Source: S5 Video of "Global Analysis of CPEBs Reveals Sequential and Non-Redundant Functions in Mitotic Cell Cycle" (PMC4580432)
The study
CPEB1-4 are RNA-binding proteins that control poly(A) tail length and translation of mRNAs carrying a CPE sequence. The authors deplete each one separately in HEK-293 cells, using shRNAs switched on by IPTG, and examine the cell cycle, translation and polyadenylation.

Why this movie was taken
It belongs to a set of five (control and one knockdown per CPEB) that follows chromatin in living cells. Here the cells express the CPEB4 shRNA. After two days of IPTG they were transfected with fluorescent histone H2B, which marks chromatin, and filmed one day later. Single greyscale panel, brighter meaning more H2B signal; transfection is transient, so brightness may differ between cells and some cells may be unlabelled. The caption says H2B-GFP, but the text and methods describe a red H2B (mKate2), so the colour is unsure. Images were taken every 10 min; the file has 90 frames, with no printed clock or scale bar.

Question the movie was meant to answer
How do chromosomes look and behave, and how long does each stage last, when CPEB4-depleted cells go through division?

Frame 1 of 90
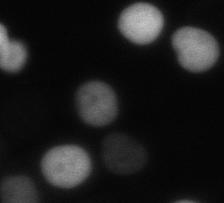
These HEK-293 cells have had about three days of CPEB4 shRNA induction, and every nucleus in view is still in interphase. Histone H2B is built into nucleosomes, so its fluorescence reports where the DNA is and how tightly it is packed. Here it fills smooth-edged, rounded nuclei almost evenly, with no condensed chromosomes or metaphase plate, so the chromatin is decondensed and the nuclear envelopes are probably intact. Small dim patches in two nuclei are probably nucleoli, which contain little chromatin. One nucleus is indented on one side, and two at the edge of the field overlap or touch; they could be recent sisters or simply neighbours. The large brightness differences between cells most likely reflect uneven plasmid uptake rather than DNA content.

In a normal division, chromosomes condense, the envelope breaks down, a spindle aligns the chromosomes, and sister chromatids separate once all are attached, usually within about an hour in human cells. In other systems, such as frog oocytes, CPEB proteins control poly(A) tails and translation of cell-cycle mRNAs. The movie asks whether losing CPEB4 disturbs these steps or their timing. At 10-minute sampling, brief stages such as anaphase may occupy only one frame, and without the control no delay can be judged yet.

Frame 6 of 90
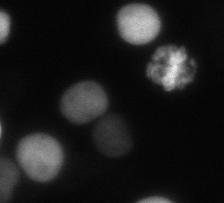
The cell with the indented nucleus has entered mitosis and is still trying to align its chromosomes. Its smooth chromatin became a coarse, ragged mass within one 10-minute step, so condensation and probably envelope breakdown were fast, and the cell was likely in late G2 or very early prophase in frame 1. The indentation may have held a centrosome, which is a guess.

Chromosomes then gathered into a central band that brightened and thickened over the next 40 minutes, while the whole mass became more compact. This is congression, in which spindle microtubules and kinetochore motors bring chromosomes to the equator. Many chromosomes still lie outside the plate, curving around two darker zones on either side, where the unlabelled spindle and its poles probably exclude chromatin. Unattached kinetochores would normally keep the spindle checkpoint on, and no anaphase is seen.

At least 40 minutes of incomplete alignment suggests slow prometaphase: the one dividing cell in the paper's control film gathers nearly all its chromosomes into a compact plate within two or three frames of condensing, about 20–30 minutes if its interval is the same. One cell in each film cannot implicate CPEB4 loss. The other nuclei remain in interphase.

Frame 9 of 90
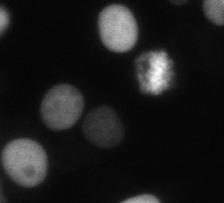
The dividing cell is still in prometaphase: it keeps drawing chromosomes into the plate but has not finished the job. Over these 30 minutes the central H2B band grew broader and denser while the scattered chromatin around it pulled inward, so congression is progressing slowly. By now the stragglers are unequal. On one side they lie close against the plate, whereas on the other a fainter arc still curves around a dark zone, probably one half of the spindle. Those chromosomes may lack stable attachment to both poles, although a tilted plate could exaggerate the asymmetry.

Chromosomes have been condensed for about 70 minutes with no sister separation, which fits a spindle checkpoint still holding back anaphase. That already exceeds the roughly 50 minutes from condensation to anaphase in the single dividing cell of the paper's control film, assuming the same frame interval. HEK-293 cells are pseudotriploid and so have extra chromosomes to align [PMC12779178], but the control shares that burden. One cell still cannot pin the delay on CPEB4 loss.

The neighbours remain in interphase; one now shows a sharper chromatin-poor patch, probably a nucleolus coming into focus.

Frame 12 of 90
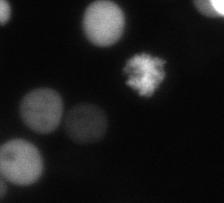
The dividing cell has not reached anaphase; its chromosome arrangement looks less orderly than 30 minutes ago. A broad plate persisted for the first 10 minutes, then H2B-labelled arms spread from its sides, and the chromatin is now a lobed mass with a notch facing the emptier half-spindle. This weakens my earlier reading of slow but steady congression. Chromosomes may be slipping off the plate, or the spindle may have three or more poles bending it into arms. A spindle turning relative to the view could also make a flat plate look lobed, and without labelled poles these cannot be separated.

Condensation has lasted about 100 minutes, which fits a checkpoint still active and is about twice the time the control film's dividing cell needs to reach anaphase.

The neighbours stay in interphase. One nucleus turns roughly half a revolution, carrying its probable nucleolus around with it; microtubule motors or rolling of the whole cell could do this.

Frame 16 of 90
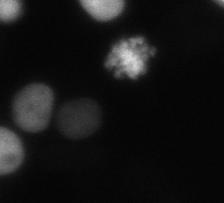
The dividing cell is still held in prometaphase, with a plate at its centre and many chromosomes that have not joined it. The plate reappears within 10 minutes as a distinct H2B band and persists as it tilts over the next 30, so the spindle is probably turning. This weakens my earlier suggestion of a spindle with three or more poles and favours a two-poled one seen at changing angles, although extra poles remain possible.

Uncongressed chromosomes now flank the plate on both sides, curving around a dark zone on one side and ending in loose clumps on the other. Similar polar chromosomes occur in other cells when the kinetochore motor CENP-E fails; whether that applies here is a guess. By the latest frame the band's edges are less distinct, so alignment is not steadily improving.

After about 140 minutes condensed, with no anaphase, the delay fits a checkpoint still active. Gradual loss of sister cohesion could also scatter chromosomes, but single chromatids cannot be resolved here. The neighbours in view remain in interphase.

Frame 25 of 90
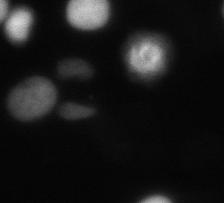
The dimly labelled cell completes chromosome segregation while its brighter neighbour stays arrested, so CPEB4 shRNA does not block every division. Its chromatin is faintly granular at frame 18, condensed and scattered by frame 19, mostly in a plate by frame 20 and fully compact by frame 21. Sister sets carrying nearly equal H2B signal, within about 6%, have separated by frame 23, implying that the checkpoint was satisfied and separase cut cohesin. Prometaphase to anaphase took about 40 minutes (30–50 at this sampling), close to the roughly 50 of the control film's dividing cell if the intervals match. By frame 25 the two sets are smoother and blurrier, consistent with decondensing daughter nuclei; a faint speck beside one of them might be a lost chromosome fragment.

The arrested cell, condensed for about 230 minutes, shows its chromosomes on and off as a compact ring around a darker centre, from frame 19 to frame 25. This could be a plate viewed along the spindle axis, or chromosomes around a collapsed, single-poled spindle; defocus limits the choice. No sister separation is seen.

The contrast may reflect variable knockdown, but heavier H2B expression or light damage in the brighter cell could also contribute.

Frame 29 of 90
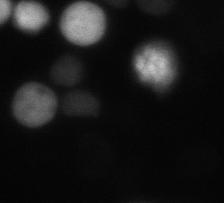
The dimly labelled cell's two daughters are rebuilding interphase nuclei, so this CPEB4-shRNA cell leaves mitosis as well as entering it. Over 40 minutes their flattened chromatin masses widen into rounder, smoother nuclei. Their H2B looks fainter because it spreads: through frame 28 each nucleus keeps its total signal to within about 5% while its area grows by roughly 15–30%. Known drivers of this step are falling Cdk1 activity, a resealed envelope and nuclear import. The two daughters hold nearly equal H2B signal, arguing against gross missegregation. A faint speck stays beside one daughter through frame 28 and then is no longer seen; it could be a small lost chromosome fragment, although its DNA content is unproven.

The brighter cell stays arrested, now condensed for about 270 minutes. The ring it showed for about an hour is lost after frame 25, which leaves a turning plate, shifting chromosomes or a spindle changing form all possible. By frame 29 its chromatin is a coarse, clumped mass with a lobe on one side, and no two separating sets appear. Continued checkpoint arrest fits; cohesion fatigue or early death is possible, but neither is shown. The other neighbours remain in interphase.

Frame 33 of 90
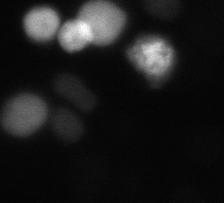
The brighter cell is still in mitotic arrest, with its chromatin condensed for about 310 minutes and its chromosomes still being rearranged. The clumped mass draws into a broad oblique band by frame 31, then becomes an angular cluster with a dense, branched core and fainter projections within 20 minutes. Such reshaping suggests that spindle forces still act on the chromosomes, although turning of the whole cell could contribute. With no paired sister masses and no smooth nucleus re-forming, neither anaphase nor mitotic slippage is seen, so a persistent checkpoint remains the simplest reading. The absence of dense round chromatin fragments gives no sign of apoptosis yet.

The dim cell's daughters keep smooth nuclei and elongate side by side, probably as the cells respread in G1.

Two smaller, similar-sized nuclei, possibly sisters, shift farther into view. One slides over or under the large neighbour; their shared bright patch is summed H2B signal, not condensation.

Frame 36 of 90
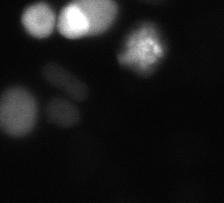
The arrested cell is still in mitosis, about 340 minutes after condensing, but its chromosomes are now scattered instead of gathered at an equator. The branched core breaks up within 10 minutes into a rounder, granular cluster pierced by small dark gaps, and no plate re-forms over the next 20. By frame 36 bright clumps surround one dark gap, possibly a spindle pole seen end-on, while a chromatin projection juts from the opposite side.

Losing the plate for this long fits a failing spindle or cohesion fatigue, in which prolonged pulling separates sisters without a true anaphase; a plate seen face-on is also possible. The edges look softer, which could hint at early slippage, but the coarse texture persists and defocus could explain it. Neither a smooth nucleus nor apoptotic fragments appear.

The smaller nucleus now overlaps its large neighbour more extensively, so these cells are crawling over one another. The dim daughters remain in interphase.

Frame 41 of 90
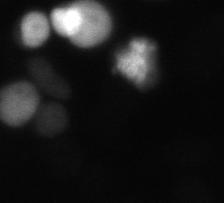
The arrested cell is still in mitosis, about 390 minutes after its chromosomes condensed, and it still cannot hold them in a stable plate. Its scattered cluster becomes a branched mass with notches within 10–20 minutes, loosens into a rounder, radiating mass by frame 39, then gathers again into a dense three-lobed core with dimmer chromatin along one side. This repeated gathering and loosening suggests that microtubules still pull on the chromosomes, although rotation of the rounded cell could account for part of it.

The coarse, sharper-edged chromatin now weakens my earlier hint of slippage, since a re-forming nucleus should become smoother. The lobes and notches make a spindle with extra poles plausible again; cohesion fatigue remains an alternative, and neither can be proved without spindle or kinetochore labels. There are no separating sister masses or apoptotic fragments.

The dim daughters and other neighbours stay in interphase, their nuclei only shifting and changing outline as the cells move against each other.

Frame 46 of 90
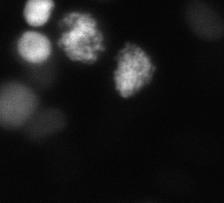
The large bright neighbour has now entered mitosis and, like the first cell, reached a disordered prometaphase. Its chromatin is still smooth at frame 43 but coarse and ragged one frame later, so visible condensation, and probably envelope breakdown, took about 10 minutes. Its nucleus was already large, as expected of a G2 cell with replicated DNA. At first the chromosomes surround a dimmer centre. By frame 46 some gather in an oblique band while others curve around darker zones, probably where spindle microtubules exclude chromatin. Only 20–30 minutes in, this is still compatible with normal congression; whether this cell also stalls will be more informative.

The first cell is still arrested after about 440 minutes. Its chromosomes shift from a notched mass to a granular oval, with no stable plate, sister separation or smooth nucleus, so checkpoint arrest remains likely and cohesion fatigue possible.

The overlapping small nucleus slid clear as its neighbour entered mitosis, perhaps displaced by mitotic rounding. It and the other interphase nuclei remain smooth.

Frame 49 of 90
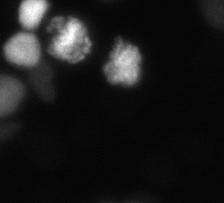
The second mitotic cell is repeating the first cell's fault: it builds a plate quickly but leaves many chromosomes outside it. Within one 10-minute step the oblique H2B band sharpens into a distinct, bright plate, and it holds its orientation for the next 20 minutes. Such a stable axis suggests a working two-poled spindle. Yet a broad arc of chromosomes still curves around one half-spindle, and a smaller clump sits beyond the other. These chromosomes are barely recruited, so fast early congression is followed by a stall, perhaps because they lack attachment to both poles.

About 50 minutes after condensing, this cell is not yet clearly delayed, although the dim cell had a compact plate within about 20–30 minutes. Two similar cells make a shared cause more likely, but both express H2B strongly, so CPEB4 loss is not isolated.

The first cell remains condensed after about 470 minutes. Its granular mass changes from oval to angular to lobed without a plate or anaphase, so its arrest continues. Neighbouring nuclei stay smooth.

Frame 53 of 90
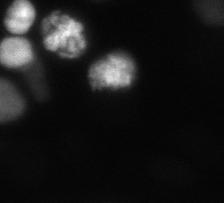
The second mitotic cell is now clearly delayed, and its plate is loosening instead of finishing. It keeps a distinct H2B band for 10 minutes, then the band broadens and frays into a branched, slightly tilted bar. Chromosomes still flank it on both sides, including a clump inside one half-spindle. About 90 minutes after condensing it has no anaphase, whereas the dim cell took about 40 and the control film's dividing cell roughly 50 if the intervals match. This strengthens the resemblance to the first cell: early congression works, but alignment is neither completed nor held, probably keeping the checkpoint on. Weak kinetochore attachment or motor failure would fit; neither is shown.

The first cell remains arrested at about 510 minutes. Its chromatin looks smooth and elongated by frame 52, but coarse clumps return 10 minutes later, so it did not slip out of mitosis or divide. Because its neighbour stays sharp, this cell probably tumbled or lifted out of focus, as loosely attached rounded cells can. The interphase nuclei remain smooth-edged; one small bright nucleus gains a brighter patch, of uncertain meaning.

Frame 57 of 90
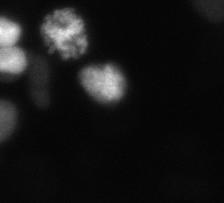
The second mitotic cell is still in prometaphase about 130 minutes after condensing, and it maintains a plate without recruiting all its chromosomes. Its frayed bar tightens into a distinct H2B band by frames 54-55, so my earlier reading of steady loosening was too strong. Chromosomes still arc around darker zones on both sides, probably the two half-spindles, and by frame 57 the band is ragged again. Gathering and loosening around a fairly constant axis suggests a two-poled spindle that pulls chromosomes in but cannot bring or keep all of them at the equator. Unattached kinetochores would then hold off anaphase, although they are not visible here.

The first cell, condensed for about 550 minutes, shows softer, more even chromatin for roughly 30 minutes, then a notched, two-lobed mass. This makes mitotic slippage into a lobed nucleus more plausible than before, but it regained clumps after a similar smooth phase, so defocus remains a strong alternative. It has produced no separated sister sets or apoptotic fragments. Neighbouring interphase nuclei mainly shift position.

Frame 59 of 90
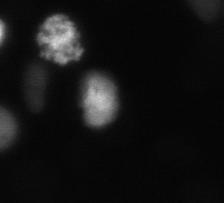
The first cell is still undivided about 570 minutes after condensing, and its chromatin has looked soft and fairly even for about 50 minutes. The mass lengthens with a notch on one side, then becomes a smoother oval within 10 minutes. Mitotic slippage could look like this: cyclin B slowly degrades despite an active checkpoint, and one nucleus re-forms around unseparated chromosomes. However, this cell already spent about two hours in a similarly soft-textured phase, around frames 20–32, and later regained crisp clumps. Its edge is again less sharp, so defocus or rolling of a rounded cell explains the change at least as well. No sister sets separate.

The second cell remains in prometaphase at about 150 minutes. Its central band is fading: by now only a weak, ragged bar stands out among coarse, uncongressed chromosomes, so its plate is neither completed nor resolved into anaphase.

One of the paired bright interphase nuclei nearly disappears at the field's edge, probably by moving out; the dim neighbour stays smooth.

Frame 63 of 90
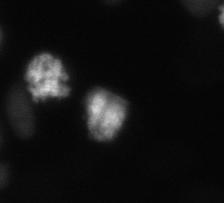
The second mitotic cell has lost the plate it had held, about 190 minutes after condensing. Its already fading H2B band is gone by frame 61, leaving a granular mass pierced by darker gaps. The chromosomes then pack into a dome with a denser base, with a cluster of small round clumps jutting out in one frame and partly drawn back in the next. Its axis had turned only slowly before, so this suggests a failing spindle or cohesion fatigue, although the cell turning could also hide a plate. The timing would suit fatigue: HeLa cells kept from anaphase by a CENP-E inhibitor scatter their chromosomes about 164 minutes after envelope breakdown [PMC3149067]. No anaphase is seen.

The first cell, at about 610 minutes, does not settle into one smooth nucleus: its even chromatin becomes angular, shows a dense oblique band, then two parallel dense masses divided by a dimmer groove. A late, poor anaphase is possible, but dimmer chromatin still surrounds both masses and they have not moved apart. A cleft, lobed nucleus after slippage, or a rearranged arrested mass, fits as well.

The dim neighbour stays in interphase.

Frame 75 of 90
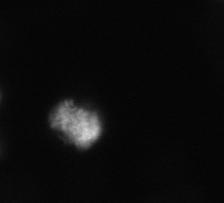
The first cell is still arrested in mitosis, about 730 minutes after its chromosomes condensed. Its two parallel masses merge into one oval within 20 minutes instead of moving apart, so they were not a late anaphase. The chromatin is briefly waisted into two lobes at frame 66, then bends into a bean shape, becomes ragged, rounds into a granular cluster and ends as a notched, coarse mass. That returning granularity argues against slippage; the smoother phases were more likely defocus or rotation of a rounded cell. Cyclin B–Cdk1 activity has probably stayed high enough to keep the chromosomes condensed. No stable plate returns, which fits a failed spindle or cohesion fatigue; in other human cells, scattered chromosomes stay condensed for hours before the cell dies or exits [PMC3149067].

The second cell does not rebuild its plate. Its chromosomes gather into a rounded, granular cluster with small clumps projecting, and it slides out of the field still condensed at about 280 minutes, without anaphase, leaving only a glow at the margin. It looks more compact and brighter at the end. The dim interphase neighbour shifts out with it, so this is movement, not death.

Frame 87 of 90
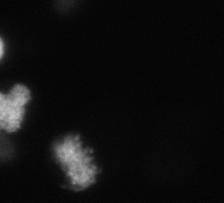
The first cell remains arrested about 850 minutes, roughly 14 hours, after its chromosomes condensed, and they are still being reshaped without separating. The mass bends into a C by frames 79–81, compacts, then by frame 87 stretches into a broad bar with small chromosome clumps fringing one side. Spindle forces may still be gathering chromosomes into a crude plate, though a rolling cell could show the same mass edge-on. The crisp clumps again argue against slippage.

The second cell moves back in from the edge beside its dim, smooth neighbour. It is almost certainly the same cell, since a glow stayed at that spot on the margin for the few frames it was out of view. It too is still arrested, at about 430 minutes. Its chromosomes pass from a knobbly mass to a compact, rounded one, then a notched, lobed shape, with no stable plate, anaphase or apoptotic fragments. Two such long arrests, against one control-film division of roughly 50 minutes if the intervals match, fit a persistent checkpoint with failed alignment or cohesion fatigue, but so few cells cannot alone assign the cause to CPEB4 loss.

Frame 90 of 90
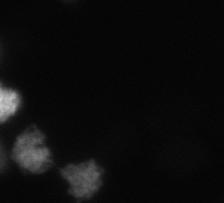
The first cell finally pulls its chromatin into two masses, about 860 minutes after its chromosomes condensed. Within 10 minutes the bar stretches along its own length into a dumbbell joined by a thick chromatin bridge. The bridge then thins to a strand and is barely visible by frame 90. The bar was therefore probably early separation, not the crude plate I proposed.

No two neat sister sets part from a plate, so this looks like a disordered anaphase or a cleavage furrow squeezing poorly separated chromatin. The unlabelled membrane cannot decide, and whether the bridge broke or merely faded is unclear. The split is uneven: one mass holds about 57–62% of the H2B signal, whereas the dim cell's sisters were nearly equal. The masses broaden and dim while the total signal is almost unchanged at frame 89, so the chromatin is spreading. That fits early decondensation and mitotic exit, although both masses remain ragged and no round nucleus has formed. Daughters with unequal DNA are likely but unproven.

The second cell stays condensed at about 460 minutes and drifts partly out of view. The control film's cell divides cleanly in about 50 minutes if its interval is the same, but more cells are needed before attributing these delays to CPEB4 loss.

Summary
H2B reports chromatin packing. Mitosis condenses chromosomes, the spindle brings them to the equator, and the checkpoint delays sister separation until kinetochores attach. The film spans about 14.8 hours (frame 1 = 0), after roughly three days of CPEB4 shRNA induction.

The first bright cell condensed its chromatin by about 10 min and formed a plate by 50 min, but left many chromosomes outside it. It then gathered, scattered and reshaped them for about 14 hours. After about 870 min its chromatin pulled into two ragged, unequal masses joined by a thinning bridge (frames 88–90).

A dim cell condensed by 180 min, formed a compact plate by 200 min, separated its sisters by 220 min and rebuilt two similar nuclei by 280 min, with a faint speck beside one of them for 30 min.

A second bright cell condensed at 430 min, held an incomplete plate, then lost it by about 600 min. It slid out at about 710–720 min and was almost certainly the cell that returned some 50 min later, still condensed at the end. The other nuclei in view mostly stayed in interphase.

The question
The movie answers partly. In two cells, condensation and early congression were quick, but alignment was neither completed nor held (frames 6–16, 46–63). Prometaphase then lasted about 14 hours in one cell and more than 7.5 in the other. Persistent checkpoint activity is the likely reason, but it was not measured. The first cell's eventual separation was bridged, uneven and disorderly (frames 88–90).

In the paper's control film, the one dividing cell reached anaphase five frames after condensing, about 50 min if the interval is the same, with a compact plate by two. The arrested cells are far outside that. Yet the dim cell took only about 40 min (30–50; frames 19–23), so division is not always blocked. Three cells against one control cell, without knockdown level or spindle and kinetochore labels, cannot assign the delay to CPEB4 loss or give typical durations.

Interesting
1. Both arrested cells expressed H2B strongly, whereas the dim cell divided on time. Knockdown may vary, or H2B load or light damage may contribute. In the paper's CPEB1-knockdown film a cell stays condensed throughout although it is dimmer than its neighbours, so heavy H2B is not required for a long arrest there. The pattern rests on few cells; the cause is uncertain. Sort control and knockdown cells by H2B level, vary light dose, and rescue with shRNA-resistant CPEB4.

2. Both arrested cells built plates, kept chromosomes outside them, then lost the plates about 2.5–3 hours into mitosis. Polar chromosomes followed by scattering through cohesion fatigue also occur when CENP-E is inhibited, at about 164 min in HeLa cells [PMC3149067] and 347 min in tetraploid HAP1 cells [PMC10257419]. Poor kinetochore attachment or motor failure could act here too. I am fairly confident of the pattern, less so of plate loss because cells may rotate. Image tubulin, centromeres and CENP-E in three dimensions, and count single chromatids in spreads.

3. The first cell split its chromatin without a visible clean anaphase, roughly 60:40 by H2B signal. Late disordered anaphase, or a furrow squeezing unseparated chromatin, could yield aneuploid daughters. A cell in the CPEB2-knockdown film ends in a similar way, with two ragged masses that stay irregular, so this ending is not peculiar to CPEB4. The bridge is clear; the mechanism is not. Add membrane and cyclin B reporters, film longer, inhibit the checkpoint kinase Mps1, and measure daughter DNA content.

